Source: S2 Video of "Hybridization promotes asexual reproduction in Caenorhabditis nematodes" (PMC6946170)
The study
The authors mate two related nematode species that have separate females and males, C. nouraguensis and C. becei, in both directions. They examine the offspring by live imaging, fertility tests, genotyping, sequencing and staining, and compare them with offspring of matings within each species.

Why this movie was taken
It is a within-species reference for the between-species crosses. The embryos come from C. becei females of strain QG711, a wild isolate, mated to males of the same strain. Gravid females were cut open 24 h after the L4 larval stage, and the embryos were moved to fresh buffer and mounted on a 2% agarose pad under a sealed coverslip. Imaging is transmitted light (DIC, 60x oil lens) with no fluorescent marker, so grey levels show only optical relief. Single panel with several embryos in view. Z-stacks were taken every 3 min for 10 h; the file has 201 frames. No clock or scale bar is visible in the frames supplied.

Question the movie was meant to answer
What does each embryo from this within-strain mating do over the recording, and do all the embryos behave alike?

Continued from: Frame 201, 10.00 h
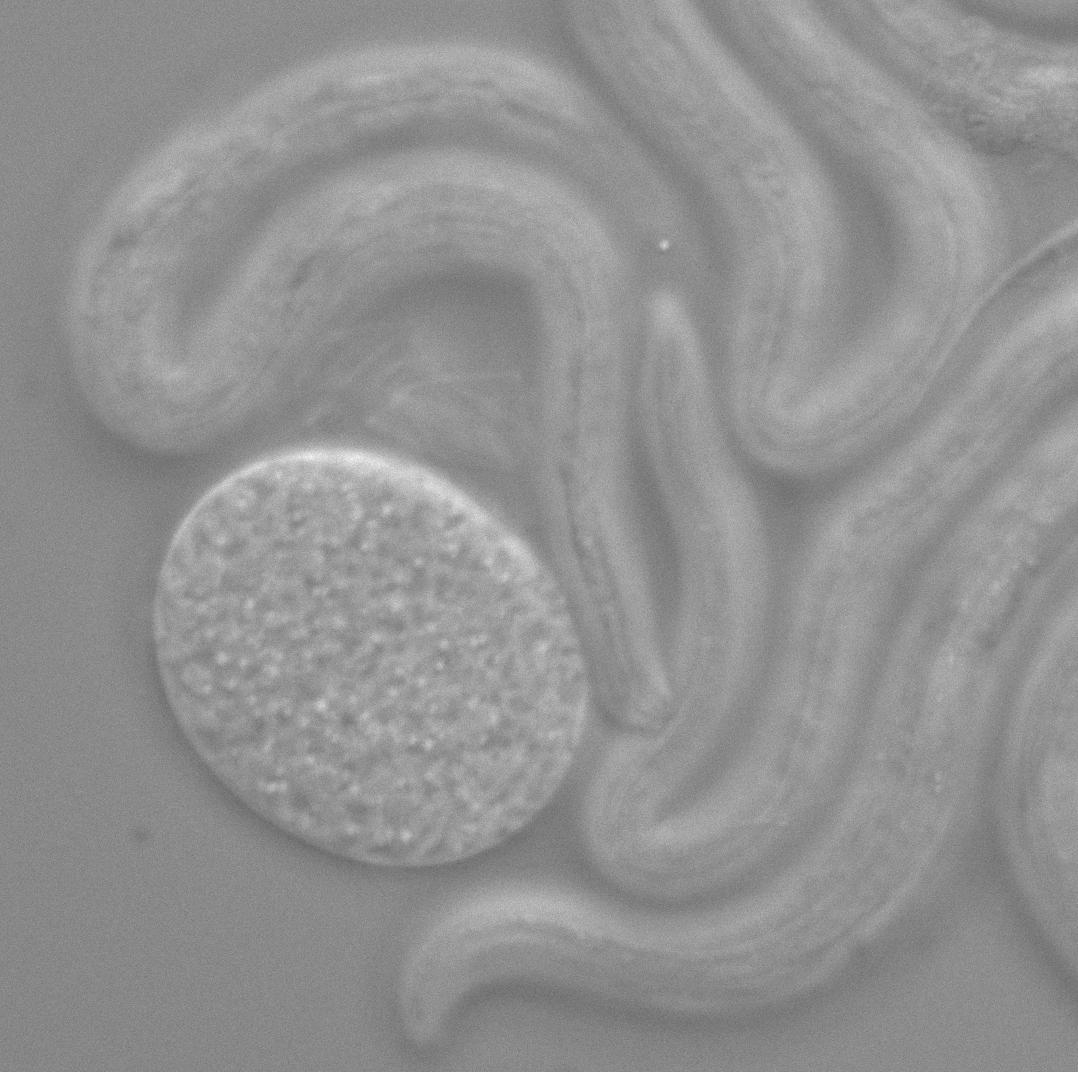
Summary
*C. becei* embryos turn a fixed volume of egg cytoplasm into a moving larva, using maternal supplies and, increasingly, their own genes. Four embryos, already cleaving at 0 h, divided into smaller cells until about 2.6 h. The upper left one then indented; the others followed from about 3.6 h and were all folding by 4.25 h. In *C. elegans*, epidermal actomyosin starts elongation and muscle contraction is needed later (PMC6027879). The same system probably acted here: the leader reached about twofold by 4.25 h, bends reversed from about 4.45 h, and the worms became roughly threefold by 6.75 h while rolling in their shells. The leader hatched at 7.80–7.85 h; right-hand, middle and lower right embryos followed, probably at 8.30–8.35, 8.35–8.40 and 8.80–8.85 h. A larva traced at 8.60 h was about five egg lengths long. Larvae kept bending vigorously to 10 h among creased shells. The fifth egg showed no cleavage, cell boundary or convincing nucleus throughout.

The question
The movie answers clearly that the embryos did not all behave alike, but only partly explains why. All four embryos cleaving at 0.00 h made coiled worms (5.50 h) and apparently hatched; the lower right worm was still enclosed at 8.80 h and gone at 8.85 h. At least two larvae were free at 7.95 h, when only one of these shells was empty, so a visitor probably came from outside the view. Larva counts therefore cannot confirm the last three hatchings, which are inferred from loss of each confined coil. The fifth egg was uncleaved from 0.00 to 10.00 h. The authors report that dissection and mounting arrest some embryos near the one-cell stage, and two similar eggs appear in their *C. nouraguensis* movie. Handling is thus a likely cause, though fertilization is unproven, and four of four is safer than four of five as the developmental baseline. Five eggs give no reliable rate, and larval viability and fertility were not tested.

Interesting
1. The uncleaved egg kept its oval outline while larvae pressed around it, and a fine outline stood off its cytoplasm from about 5.5 h. This may be an eggshell, favouring a fertilized, arrested egg. Low-to-moderate confidence: unfertilized *C. elegans* oocytes may also carry a protective envelope (PMC5603424). Staining chitin, DNA and sperm-derived chromatin would separate these possibilities.

2. The leader took about 5.2 h from first indentation to hatching, and the first larva in the authors' *C. nouraguensis* movie took about 5.4 h, so both species kept a similar pace, apparently faster than *C. elegans* near 20 °C. *C. becei* is native to 25 °C and cycles from egg to egg in under 48 h there (PMC12132450), so a warm slide or fast development could each explain this. Low-to-moderate confidence, since slide temperature is unknown. Imaging all three species from first cleavage at controlled temperature would test it.

3. The leader indented about an hour before the others, but the right-hand and middle worms hatched only about half an hour after it, roughly 4.7 h after their own indentation. Lower right took about 5.2 h, like the leader. Each embryo may run its own clock, with crawling neighbours perhaps hastening release in some. Moderate confidence in the order, low in the cause, since indentation times depend on viewing angle. Age-matched embryos imaged alone or beside hatchlings would distinguish these.

